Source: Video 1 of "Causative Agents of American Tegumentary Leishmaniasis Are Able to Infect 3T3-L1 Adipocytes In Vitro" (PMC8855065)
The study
The authors turn mouse 3T3-L1 fibroblasts into adipocyte-like cells (3T3-Ad) with a hormone cocktail, incubate them with Leishmania amazonensis or L. braziliensis, and use light and electron microscopy to examine the encounter between parasite and host cell. Promastigotes are the elongated stage with a prominent flagellum. Differentiated cultures contain cells with lipid droplets, but not every cell differentiates (about 70-80% do).

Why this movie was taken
It is the live light microscopy view that accompanies stained, fixed preparations of 3T3-Ad incubated with L. amazonensis promastigotes. It is a single transmitted-light view with no fluorescent marker, and appears unstained. A printed label, "promastigote", with a small pointer marks a parasite in the first frame; it is absent from the last. The fine grid pattern suggests filming from a monitor. The species is taken from the text around the video citation. Time after adding parasites, frame interval, playback speed and scale are not given.

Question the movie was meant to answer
How do live promastigotes behave in the presence of these host cells?

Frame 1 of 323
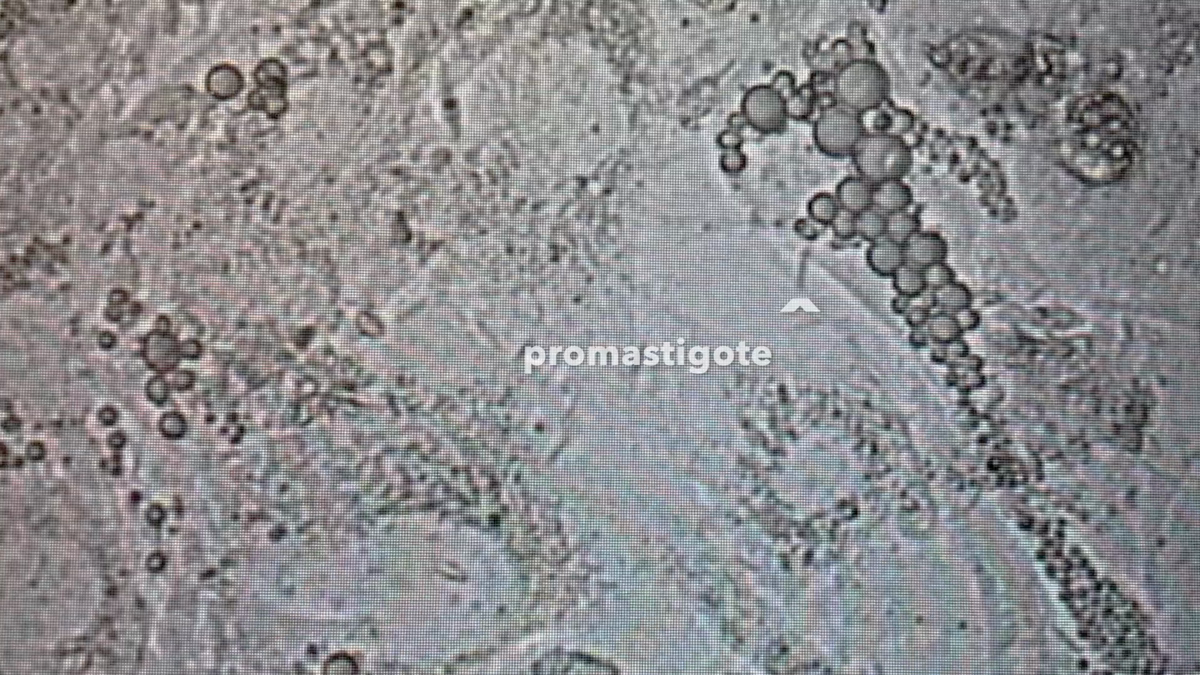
The culture pairs a flagellated parasite with fat-storing host cells. Hormone-treated 3T3-L1 cells switch on an adipogenic programme and pack triglyceride into lipid droplets, each bounded by a phospholipid monolayer and coat proteins such as perilipin. Lipid bends light more than cytoplasm does, so the droplets stand out unstained as round, dark-rimmed spheres. One adipocyte-like cell is heavily loaded, with large droplets grading into tiny ones along an elongated tract. Its droplets remain many and separate, as is usual for cultured adipocytes, unlike the single large droplet of mature white fat. Neighbouring cells hold only small clusters or granular cytoplasm around clear areas that are probably nuclei, which fits uneven differentiation.

The labelled promastigote is a slender form lying just beside the droplet chain, near a line that may be a cell margin. Leishmania promastigotes swim by beating a single anterior flagellum, which often leads in contact with host cells. In macrophages, entry depends mainly on host phagocytosis; adipocytes are not professional phagocytes, so how the parasite engages them is the open question. This still frame shows proximity only: it cannot establish motility, attachment, or whether the parasite lies above, below or inside the cell.

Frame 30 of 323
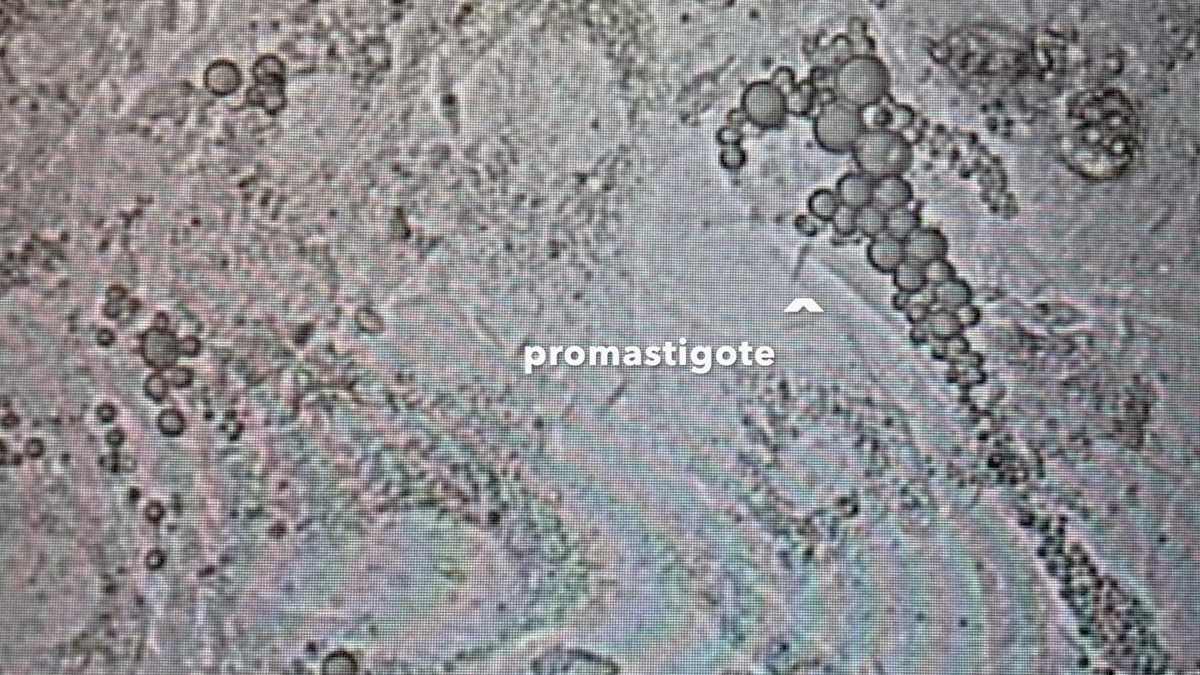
The labelled promastigote holds its place beside the adipocyte's droplet chain while its body tilts slightly. The end nearest the small droplets stays put and the free end swings by about 15 degrees, then mostly keeps that pose. Freely swimming promastigotes usually travel, so a body that turns about one end without leaving fits a parasite tethered to the host surface, perhaps by its flagellum, though so small a tilt could also come from fluid movement. A flagellum beating in place could be too fine to resolve here.

A second slender, dark body of similar size does travel. It comes into view in the clear space beyond the labelled parasite and heads obliquely toward the granular cytoplasm of another cell, while the droplets stay fixed. It may be another promastigote, but a rod-like host mitochondrion in a thin, spread cell would look much the same.

Near the smaller droplet cluster of another cell, a tuft of slender, radiating forms changes its layout while the neighbouring droplets keep theirs. These may be several promastigotes gathered and wriggling in place, though elongated host structures remain possible. The host's lipid stores show no fusion, shrinkage or regrouping, as expected over a brief observation.

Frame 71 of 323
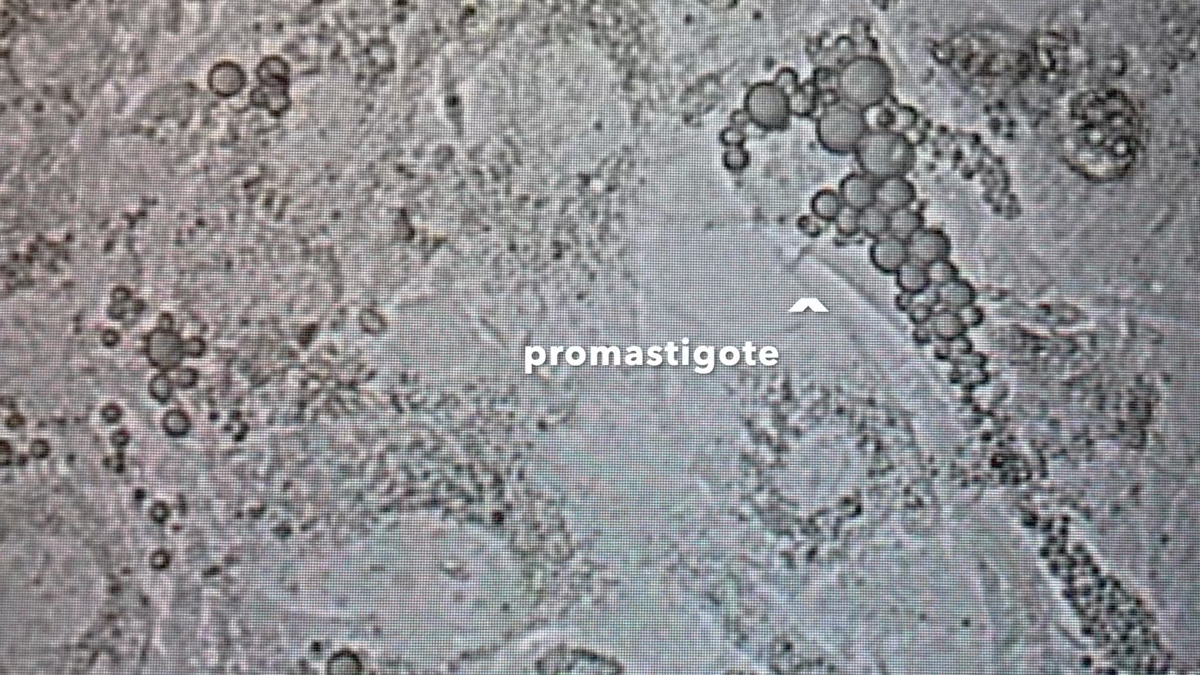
The labelled promastigote is alive or at least being actively turned: it rocks back and forth about the end nearest the adipocyte's small droplets. The free end swings out by about 25 degrees toward the upper stretch of the pale margin line, returns past its starting pose until the body stands steeply again, then swings out a second time and is strongly oblique by the end. Repeated reversal about one fixed end strengthens the tethering idea and weakens that of an inert parasite. The anchor is probably the flagellar end, with the beat rocking the body, but the flagellum is not resolved and the depth of contact is unknown.

In the clear space, the second slender body keeps moving, flexing slightly as it goes, and reaches the edge of the granular cytoplasm. It covers about one and a third body lengths while the host droplets stay fixed. If it is a promastigote, it is one that travels where the labelled cell does not; a transported host mitochondrion remains possible because the real speed is unknown.

Beside the smaller droplet cluster, the radiating tuft reshapes its spokes without dispersing. This resembles the rosettes promastigotes form in culture, though that identity remains a guess. The lipid droplets keep their sizes and neighbours, and no parasite is seen entering.

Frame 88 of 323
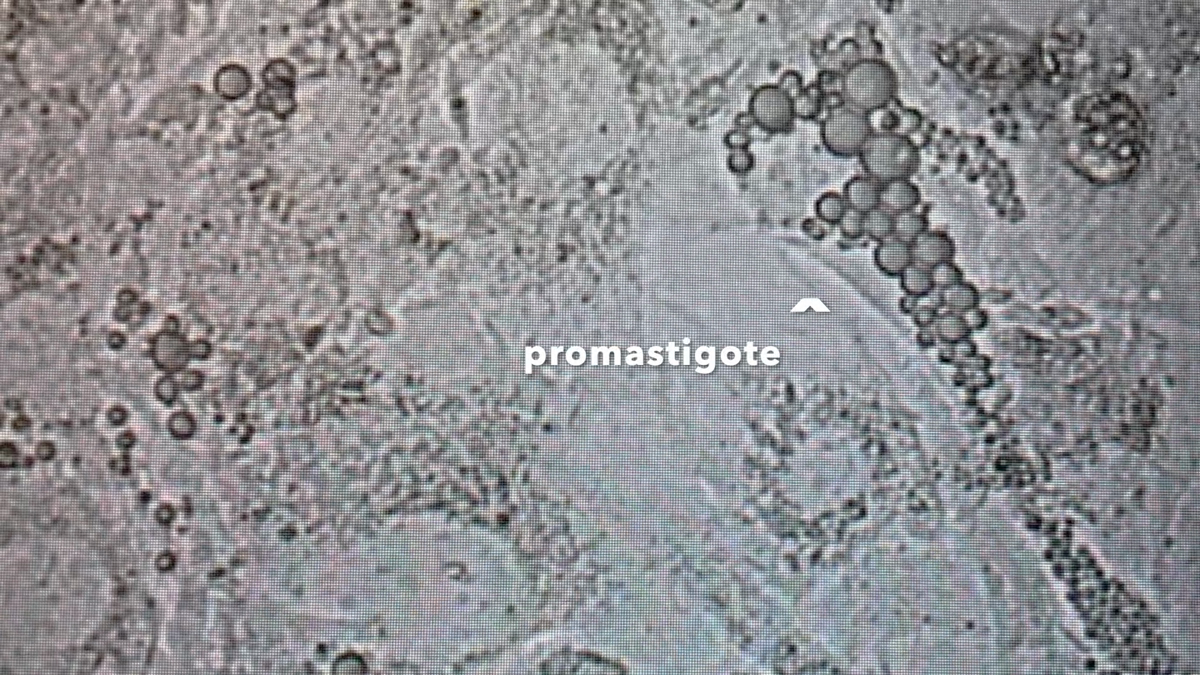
The labelled promastigote completes its swing, turning within a few frames from an oblique pose until its body lies along the upper stretch of the host margin, pointing away from the adipocyte's small droplets. The body bends slightly as it passes through the turn, then stays visible as a dark streak just outside the pale line. Its near end remains close to where it was hinged, allowing for a small slide, so the parasite has neither swum away nor been taken up. A live cell hinged at one end and driven by its flagellum is the simplest explanation. In fibroblasts, promastigotes bind by the flagellum and insert themselves without raising the host membrane (PMC13061318), so the absence of a membrane ruffle would not by itself exclude entry; here the body simply stays in view outside the droplet-bearing region.

At the edge of the granular cytoplasm beyond the clear space, a thin, curved form extends briefly past a dark granule into the clear area and then fades. It could be the body that travelled there earlier, flexing and leaving focus, or a host structure.

Beside the smaller droplet cluster, the tuft's spokes keep rearranging around a fixed centre while adjacent droplets hold their shapes. The host droplets keep their sizes and neighbours.

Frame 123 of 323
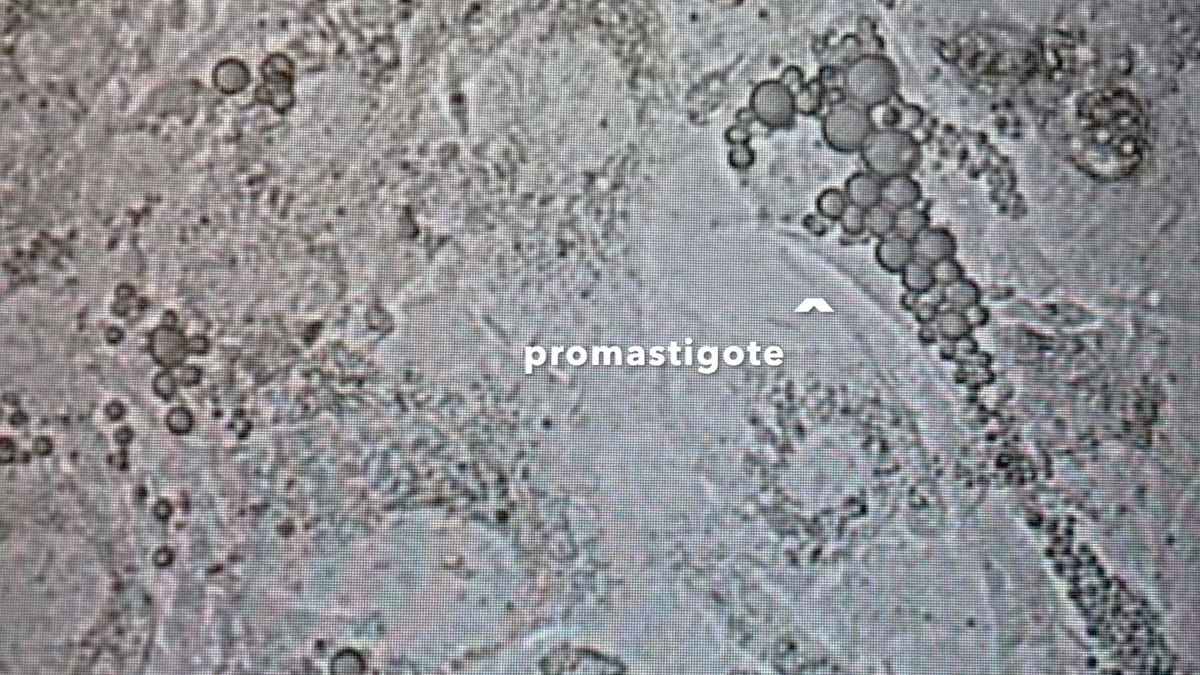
The labelled promastigote now rests against the upper stretch of the host margin. Its body stays visible as a dark streak just outside the pale line, at an unchanging angle, with its near end still close to the adipocyte's small droplets. After a large swing, a hold this steady fits a parasite lying along the host edge with its flagellum slowed or beating too finely to resolve. Adhesion along the body, or merely resting there, would look the same. Because the streak keeps its length and place, there is no sign of detachment or uptake.

A separate slender rod of similar length in the clear area, farther from the droplets, shifts slowly away from the loaded adipocyte and tips its ends the other way from its earlier slant. The margin and droplets stay still meanwhile, so the field's drift does not explain it. It may be another promastigote creeping or being carried, or a host mitochondrion in the thin cytoplasm.

Next to the smaller droplet cluster, the tuft's fine spokes rearrange more than any neighbouring granule or droplet, without leaving. The host droplets keep their sizes and neighbours, giving no sign of fusion or lipid mobilisation.

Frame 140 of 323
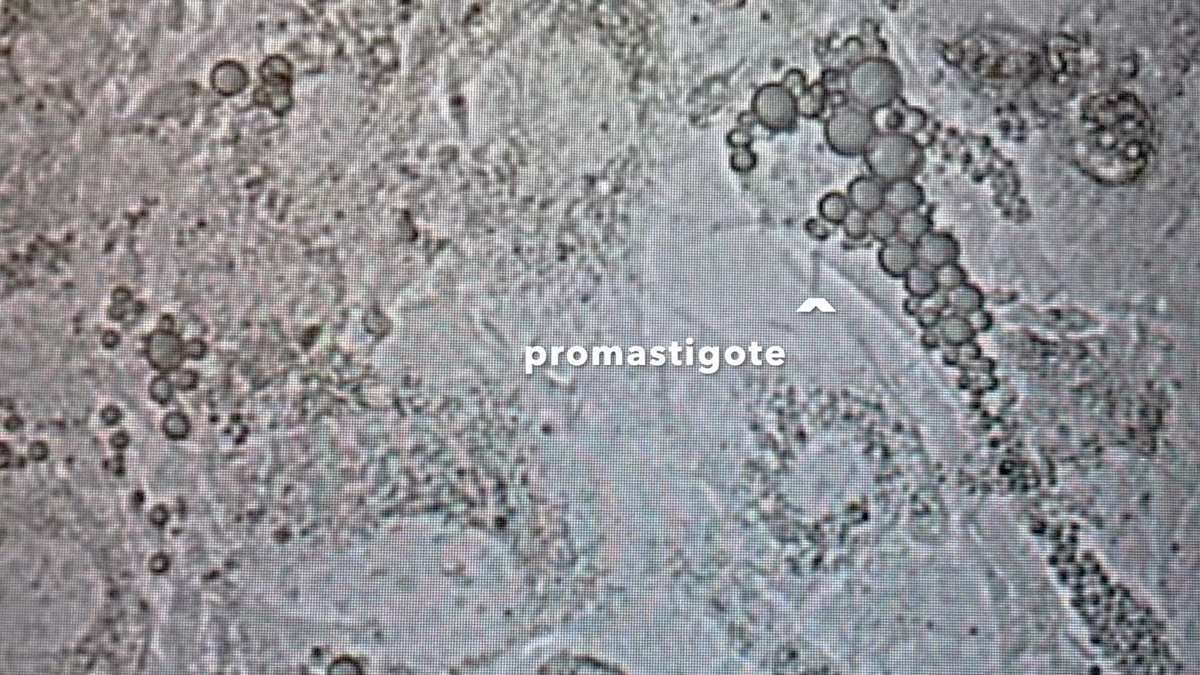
The labelled promastigote swings back out from the host margin. It stays along the upper stretch at first, then turns by about 110 degrees in roughly ten frames, looking short and blurred midway, until it again stands steeply away from the pale line with its near end beside the adipocyte's small droplets. The shortening suggests the body tips through the depth of the field as it turns. A continuous return about the same end favours a live parasite hinged there and rocked by its flagellum, and makes a replacement by a second parasite, detachment or engulfment poor explanations. The flagellum and the attachment are still not resolved.

The separate rod in the clear area moves little more and keeps its reversed tilt, a much slower behaviour than this swing.

Beside the smaller droplet cluster, the tuft's spokes change their layout around a fixed centre while nearby droplets keep theirs. The host droplets keep their sizes and neighbours, so the swing provokes no visible lipid response.

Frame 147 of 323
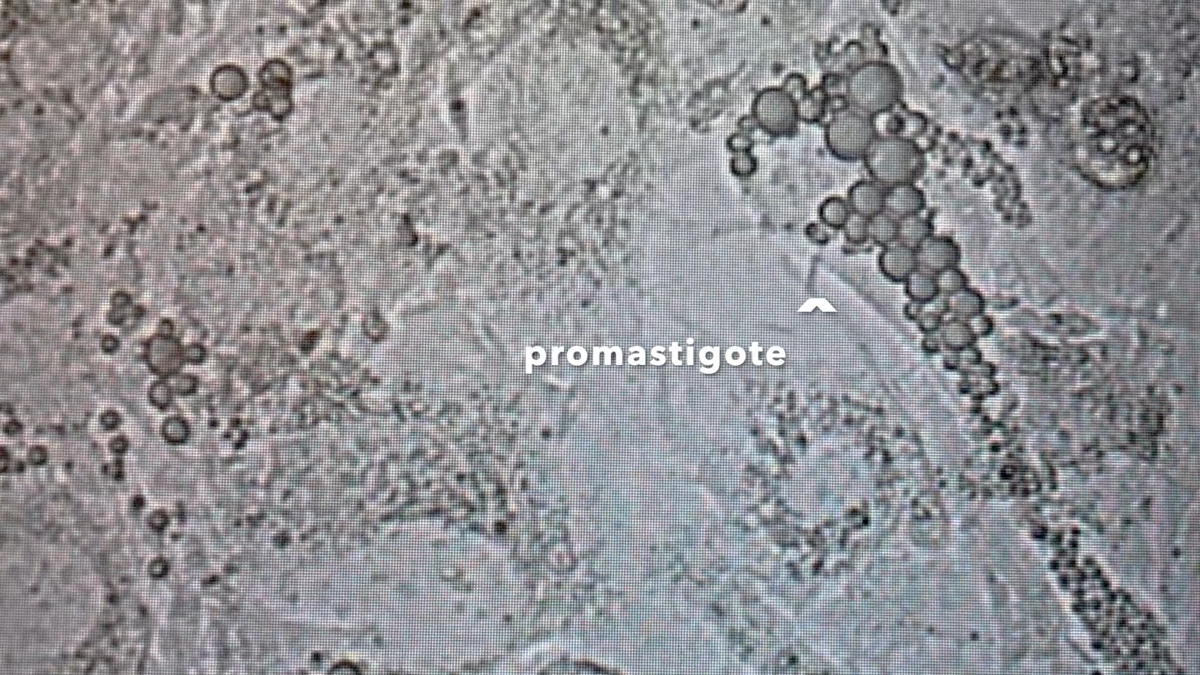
The labelled promastigote keeps rocking, but only slightly. Its near end stays beside the adipocyte's small droplets while its free end tips by about 10 to 15 degrees toward the upper stretch of the host margin, and the body remains visible throughout. So small a tilt following a large swing fits a parasite held near one end whose flagellum has weakened or is beating finely, though local fluid movement could do the same.

Across the clear space, a slender form beside the dark granule at the edge of the granular cytoplasm changes from upright toward oblique, while the granule stays still. It may be another promastigote moving in place. The tuft beside the smaller droplet cluster adjusts only a little in this brief interval. The host droplets keep their sizes and neighbours, and neither parasite entry nor a lipid response is visible.

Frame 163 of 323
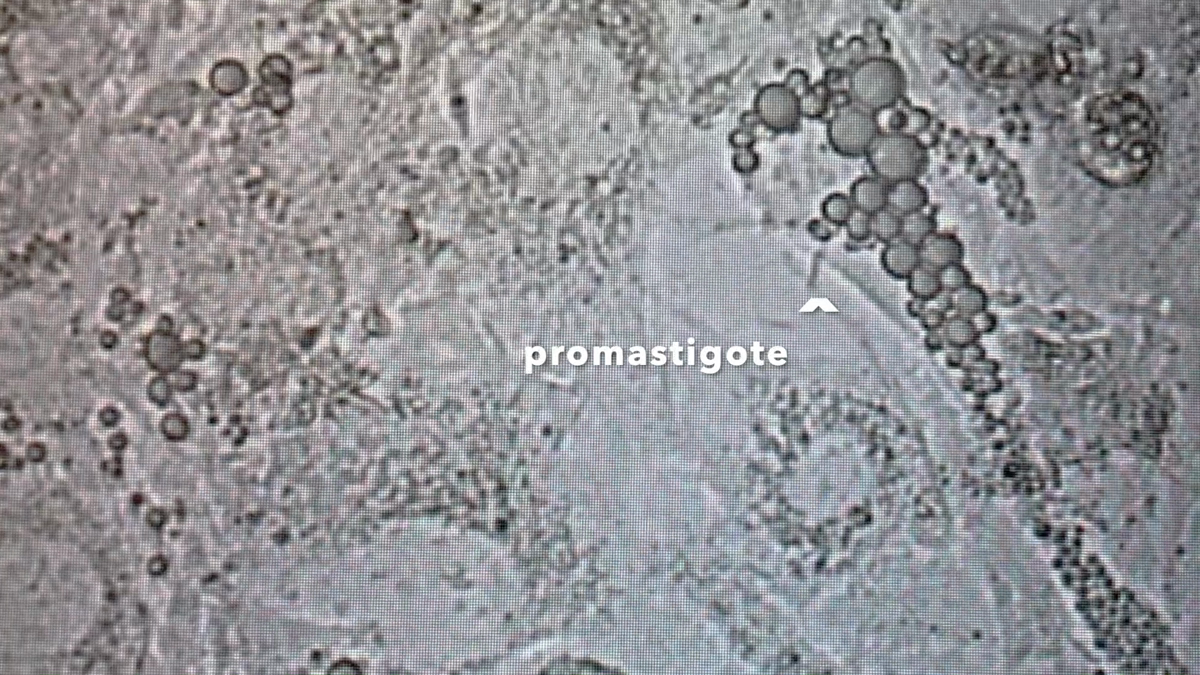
The labelled promastigote makes one small rock and then holds still. Its free end tips back toward the steepest pose and out again, by about 15 degrees each way, before settling, while the end nearest the adipocyte's small droplets does not travel. This makes a parasite merely passing through less likely and fits one held at that end. In collagen gels, L. amazonensis promastigotes alternate movement with stationary phases, unlike their continuous swimming in liquid (PMC3994643), so pauses on a host layer and its matrix are plausible, but adhesion remains an inference.

At the edge of the granular cytoplasm, the slender form beside the dark granule is first long and oblique, then looks like a short stub below the granule. It has probably tilted or moved partly out of focus, while the granule stays sharp.

The tuft beside the smaller droplet cluster rearranges into a more open fan around the same centre, clearly more than its surroundings change. The host droplets keep their sizes and neighbours, so prolonged proximity has brought neither visible uptake nor a lipid response.

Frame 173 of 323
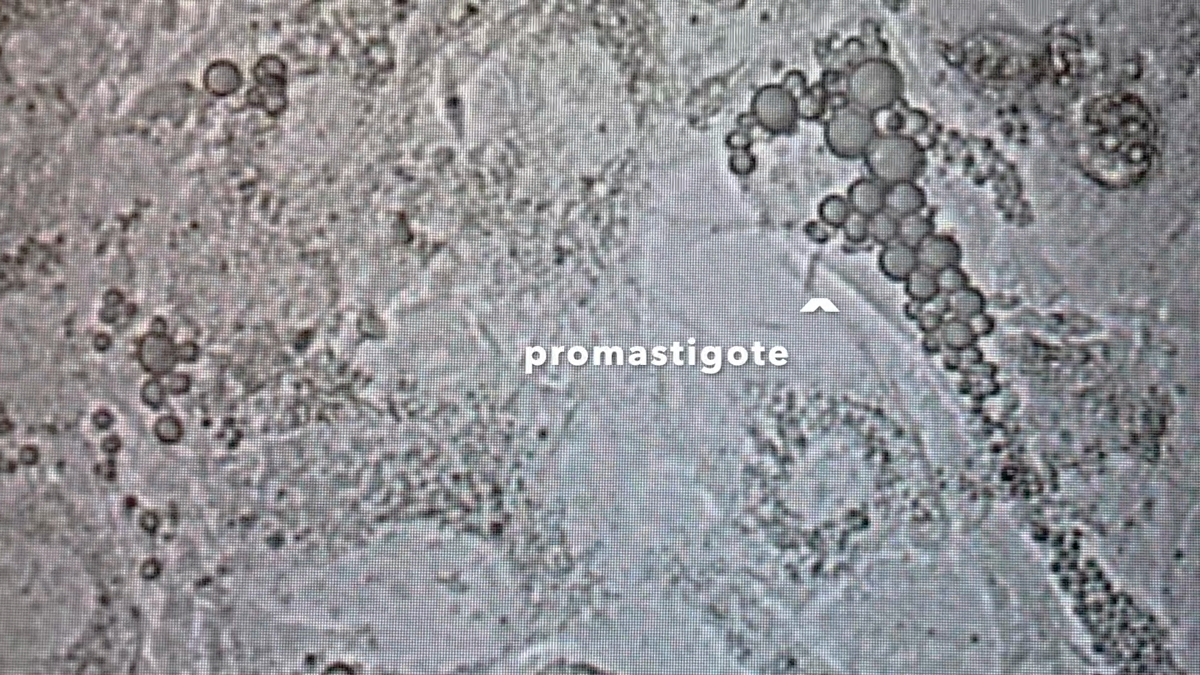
The labelled promastigote remains in its quiet phase, with its thin body standing steeply away from the pale margin line and its near end still beside the adipocyte's small droplets. It neither swings nor travels once the shared drift of the field is allowed for. This lengthens the pause rather than adding a new behaviour. A parasite held at one end, with its flagellum slowed or beating too finely to resolve, would look like this, and so would one resting unattached.

Across the clear space, the slender form beside the dark granule lengthens from a short stub into an oblique body again while the granule keeps its place. If it is a promastigote, it is moving while the labelled one rests; a flexible host structure could also shift into focus.

Beside the smaller droplet cluster, the tuft's spokes keep their radiating layout with modest local changes. The host droplets keep their sizes and neighbours, and neither uptake nor lipid mobilisation is visible.

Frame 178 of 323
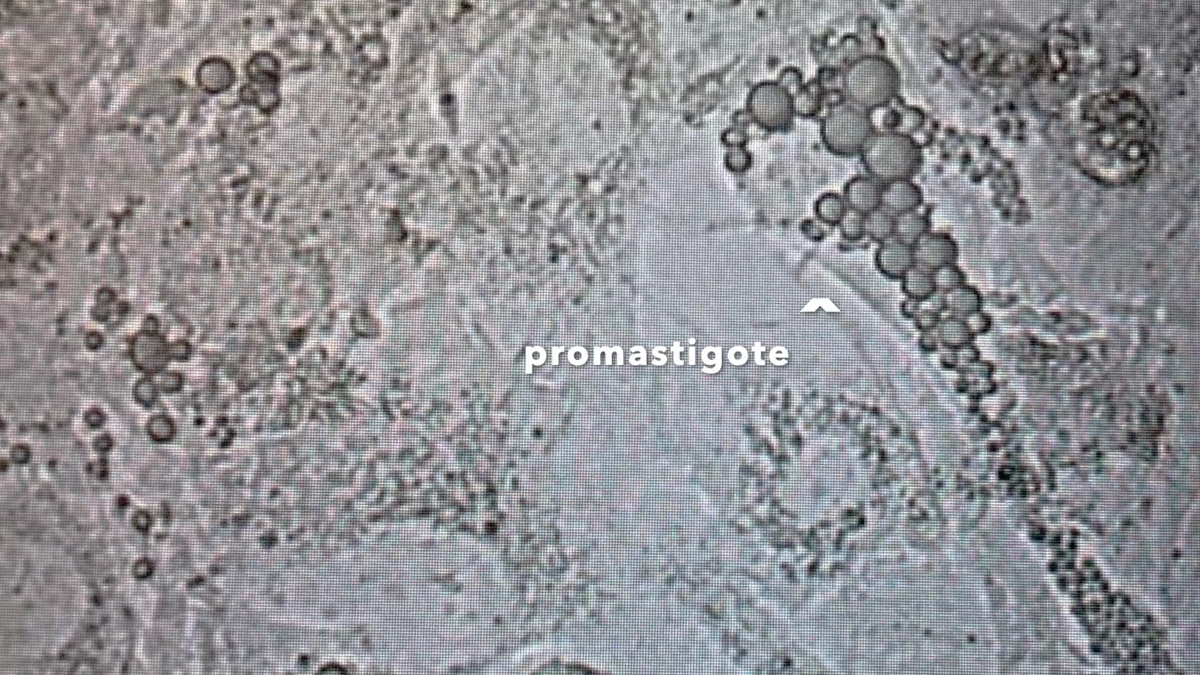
The labelled promastigote ends its pause with a pivot. Its end beside the adipocyte's small droplets stays put while the free end swings by about 30 degrees in roughly five frames, leaving the body oblique and heading toward the upper stretch of the host margin. This is the same direction as its earlier large swing, so the cell repeats a path rather than taking a new one, as expected if one end is hinged and the same flagellar stroke or nearby obstacle guides it. Flagellar beating probably supplies the force, with the flagellum perhaps serving as the tether too, but neither is resolved, and fluid flow could also nudge a passively held body.

The tuft beside the smaller droplet cluster changes only a little. The lipid droplets keep their sizes and neighbours, and no uptake is visible.

